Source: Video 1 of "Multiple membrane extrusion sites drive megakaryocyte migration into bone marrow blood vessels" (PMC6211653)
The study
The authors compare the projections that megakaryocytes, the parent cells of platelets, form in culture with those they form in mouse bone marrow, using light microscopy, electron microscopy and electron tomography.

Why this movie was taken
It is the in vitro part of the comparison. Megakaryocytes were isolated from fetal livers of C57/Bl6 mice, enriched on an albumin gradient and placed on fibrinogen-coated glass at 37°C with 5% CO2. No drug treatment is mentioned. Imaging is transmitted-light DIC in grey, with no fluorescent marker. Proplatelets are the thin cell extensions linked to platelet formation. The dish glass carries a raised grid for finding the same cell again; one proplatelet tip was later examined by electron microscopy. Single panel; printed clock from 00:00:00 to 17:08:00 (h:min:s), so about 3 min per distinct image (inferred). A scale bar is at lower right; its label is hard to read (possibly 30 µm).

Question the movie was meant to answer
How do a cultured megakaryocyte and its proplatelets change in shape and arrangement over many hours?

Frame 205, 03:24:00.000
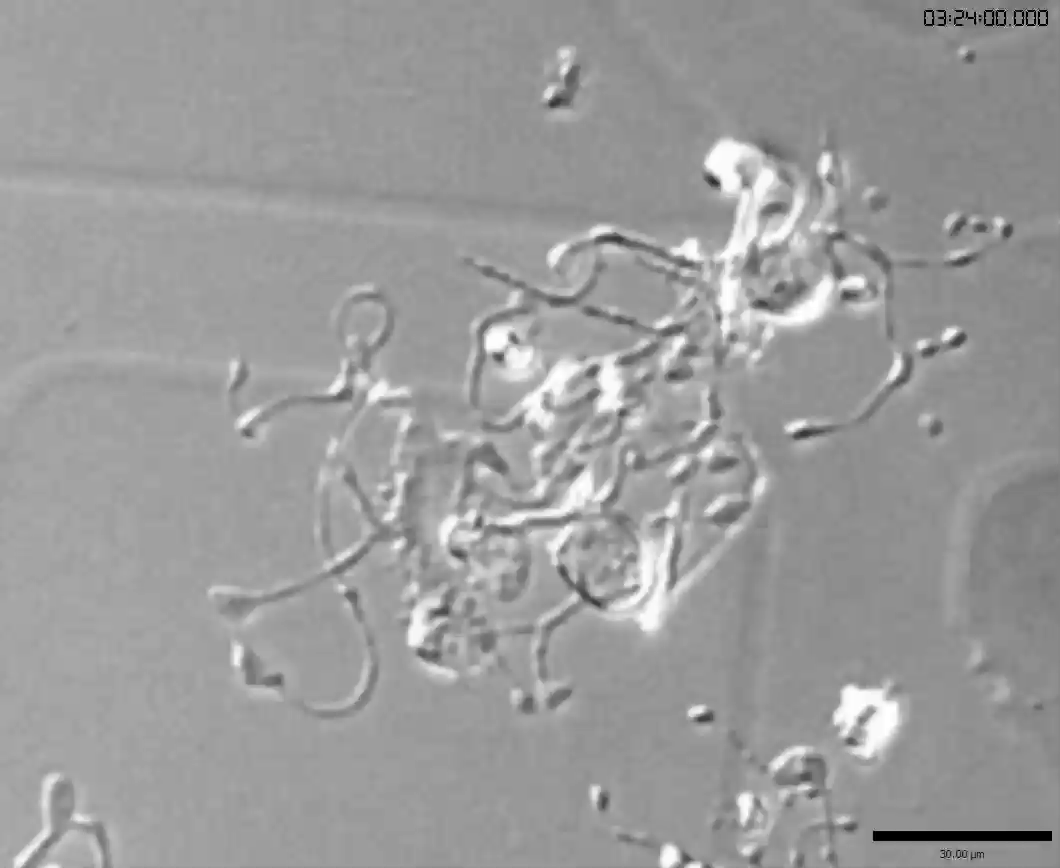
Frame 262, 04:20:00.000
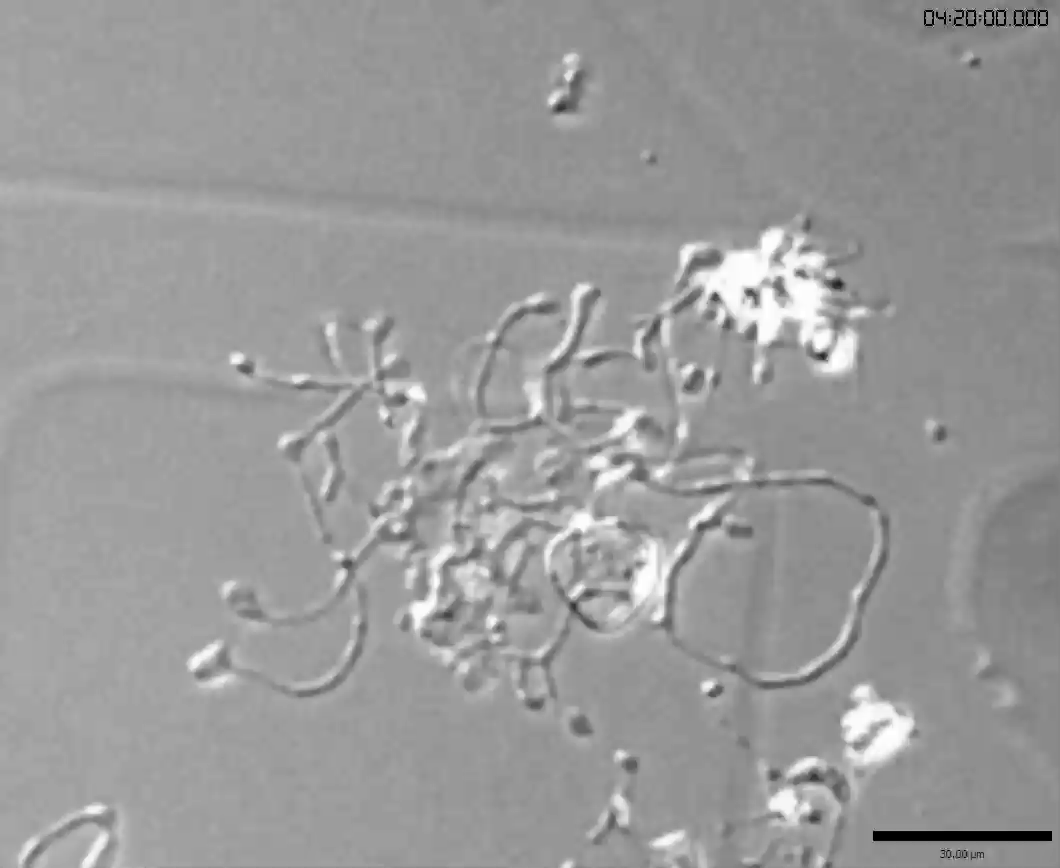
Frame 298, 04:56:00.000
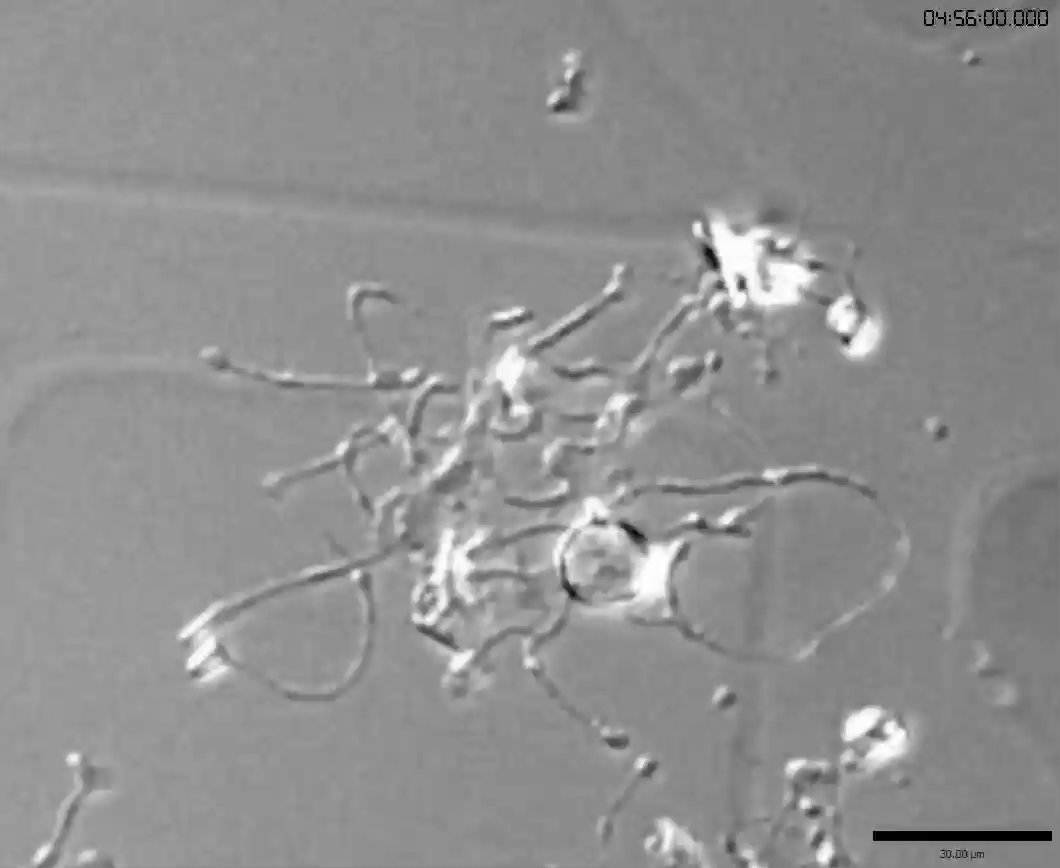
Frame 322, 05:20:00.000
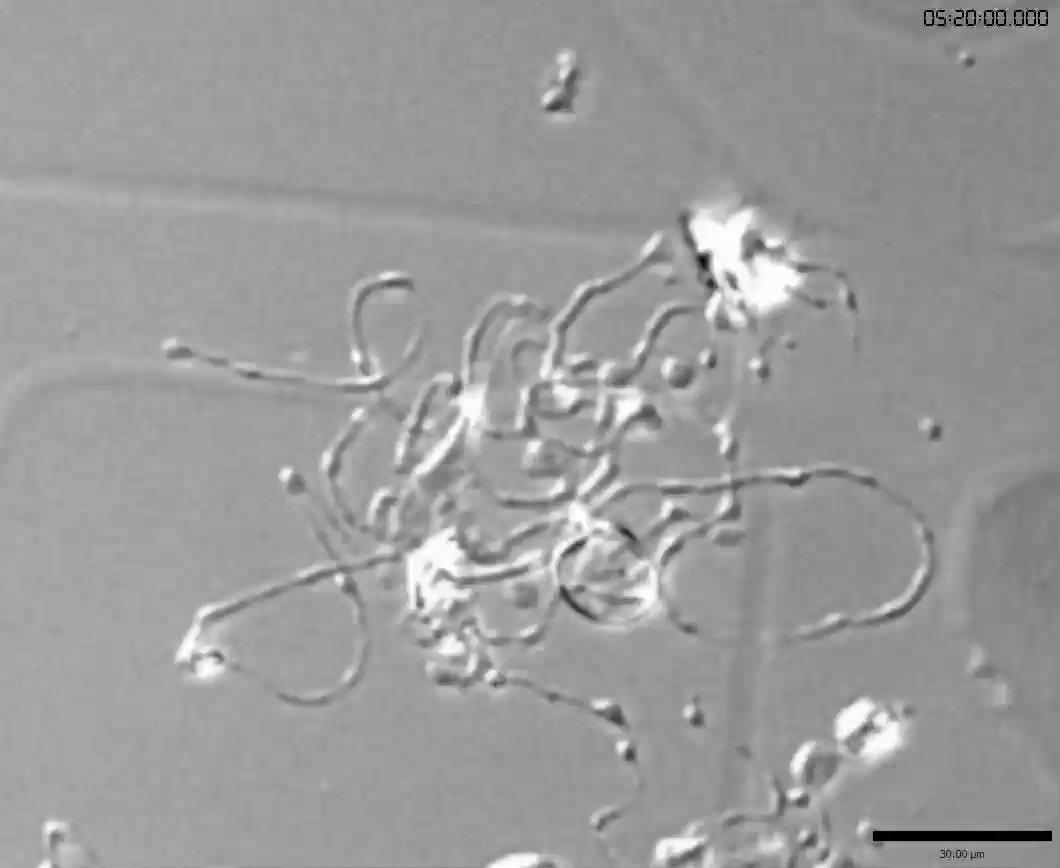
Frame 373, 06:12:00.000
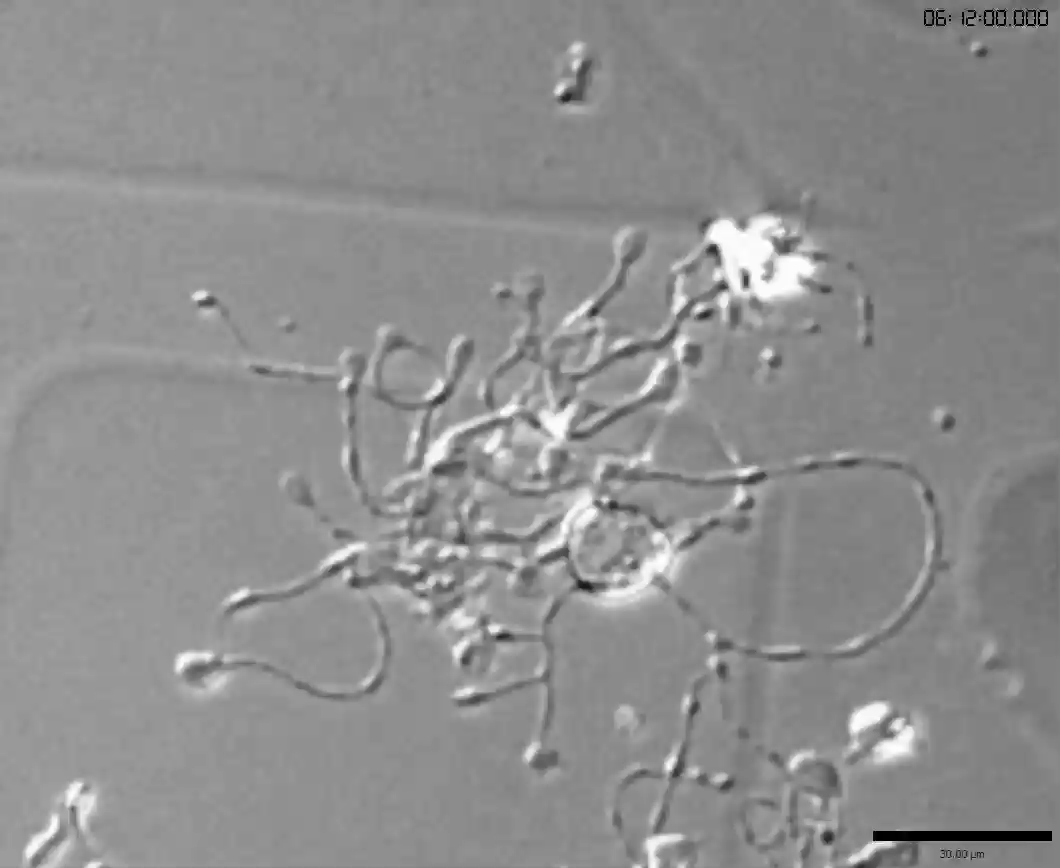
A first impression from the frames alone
The body's smooth rim may be a proplatelet bundle wound around it, and the body loses its round shape as the bundle unwinds. Seen: from 03:24 the body has a smooth, sharply edged ring, and shafts leave it tangentially rather than radially (clear at 04:54-05:52). The ring opens to a hook by 12:20. From about 12:56 the outline turns angular and then nearly triangular (15:12-16:52), with corners near the points where shafts leave. Straight rod-like strands then cross its face, and the rim splits into strands by 17:08. Inference: a shaft or microtubule bundle coiled around the nucleus and leftover cytoplasm could be an elastic reservoir, which would explain sudden lengthening without new growth. The change from round to angular would then mean loss of a hoop or pull from attached shafts. A cortical ring of a flattening cell could look similar.

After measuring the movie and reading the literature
Proplatelet strands skirt a lobe; unwinding not seen
In one filmed cell, thin platelet-forming strands run along the edge of a rounded lobe that slowly broadens and becomes more triangular, and three measurements give no sign that a coil around it pays out length while its shape changes.

This rests on one lobe of one cultured mouse megakaryocyte, filmed for 17 hours without any label. No test of cause was possible: a rim mark could not be followed into a shaft, and height and force were not measured.

The first reader proposed that the lobe's smooth rim is a proplatelet bundle wound around it, and that the lobe turns angular as the bundle unwinds. Much of the description holds. The lobe has a sharp, in places double, edge. The lower-left shaft continues along the bottom edge at frames 183-193, and late on the upper-left edge runs into the upper shaft. The upper-right edge fades near 11.8 h, and the lobe ends nearly triangular. The timing needs correcting: ring-like edges exist from the start, chords cross the face at 3-4 h, and roundness falls clearly only after about 15 h, less by automatic than by hand outlining.

Unwinding fares worse, failing three of three tests for the later hours. Projected area grows about 1.7-2 fold and perimeter by a third or more, where a hoop giving up length should shrink; the automatic outline does dip slightly after 15 h, which is the one measurement leaning the other way. The big lower-right loop lengthened at 3-5.4 h, held, then shortened as roundness was lost. A swelling on the lower shaft drifted out and back, 15.7 µm from the lobe at 7.4 h and 14.0 µm at 17.1 h. Swellings can slide, and only this shaft was tested. No store of length is needed: growth of about 0.6 µm/min is close to the 0.65 µm/min given for microtubule sliding.

The paper holds the best check. Fig. 2B is an electron-microscopy model of this cell after filming. It shows the triangular lobe as a solid body, a strand along its left side to the lower apex, and a separate beaded strand parallel to the lower-right edge. Part of the apparent rim is therefore proplatelet, as strands passing by rather than a visible coil. The image is small, shows no microtubules there and covers only the end state.

My reading is a lobe that broadens, and perhaps flattens, among shafts that skirt it. Some early contribution from shaft lying on the right edge is not excluded. Five pages of the Fig. 2 source data show only marrow, and the two other movies opened cannot test this. The paper draws the end shape without comment in the passages I read. What remains new is a time course in one cell; interest is low.

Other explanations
1. Coiled bundle as an elastic store that unwinds (about 7%). For: tangential exits; multi-stranded right rim just before the loop lengthens; the small late fall in automatic perimeter. Against: the three tests and separate strands in Fig. 2B. The deciding test, a mark on the rim followed into a shaft, cannot be run on DIC. Early payout at 2-5 h is untested. One 50 µm turn would not alone supply the roughly 80 µm gained.
2. The rim is only the DIC edge or cortex of a rounded lobe (about 18% as the whole account). For: a rounded edge gives such a ring, and its fading fits flattening. Against: arcs continuous with shafts and the EM strand on the left side. It probably explains arcs that no shaft covers.
3. Focus or compression artefact (about 5%). Out-of-focus shafts brighten, and the apparent 25 to 50 µm jump at frames 189-195 probably reflects tilt and an incomplete trace. The slow broadening survives registration and two outlining methods; the loss of roundness is smaller by the automatic one.
4. Sudden lengthening without new growth: not needed. The sustained rate is about 0.6 µm/min; a review gives 0.65 µm/min for sliding-driven elongation in permeabilised cells.

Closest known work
Nearest: PMC6211653 (source, passages and Fig. 2 opened). Same cell; Fig. 2B draws the triangular lobe and adjacent strands. What is left as new is only the time course: rim arcs continuous with shafts for hours, broadening, and late loss of roundness, in 1 cell.
PMC11285727 (review, passages opened): microtubules move to the cell cortex, bundle and slide before and during proplatelet growth; 0.65 µm/min in permeabilised cells. Same: cortical bundles leading into extensions, similar rate. Differs: no shaft skirting a remaining lobe.
PMC6194603 (passages opened): bundling, sliding and coiling in proplatelet end swellings and released fragments. Differs: platelet-sized swellings, not a lobe 15-20 µm across.
PMC5860797 (abstract opening only): marginal band as a hoop in platelets; analogy only.
A search for a shaft wrapped round the cell body as a length store found nothing on that idea; the search covers openly licensed titles and abstracts only.

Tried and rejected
Payout tested by perimeter, loop length and swelling position; none supports unwinding in the period of shape change. First kymograph failed through invalid values and was discarded; in the corrected one tracking before 7 h is poor (IQR 9-10 µm) and not used. Peeling of the upper-right rim at frames 671-743: the upper shaft is already beside the rim at 671 and the rim fades, with no clear lift-off. Hand outlines cover 23 frames and loop traces 14 frames, as coarse polylines by one observer; no repeat tracing of loops. The automatic outline used hand-set centres, so it is only partly independent.

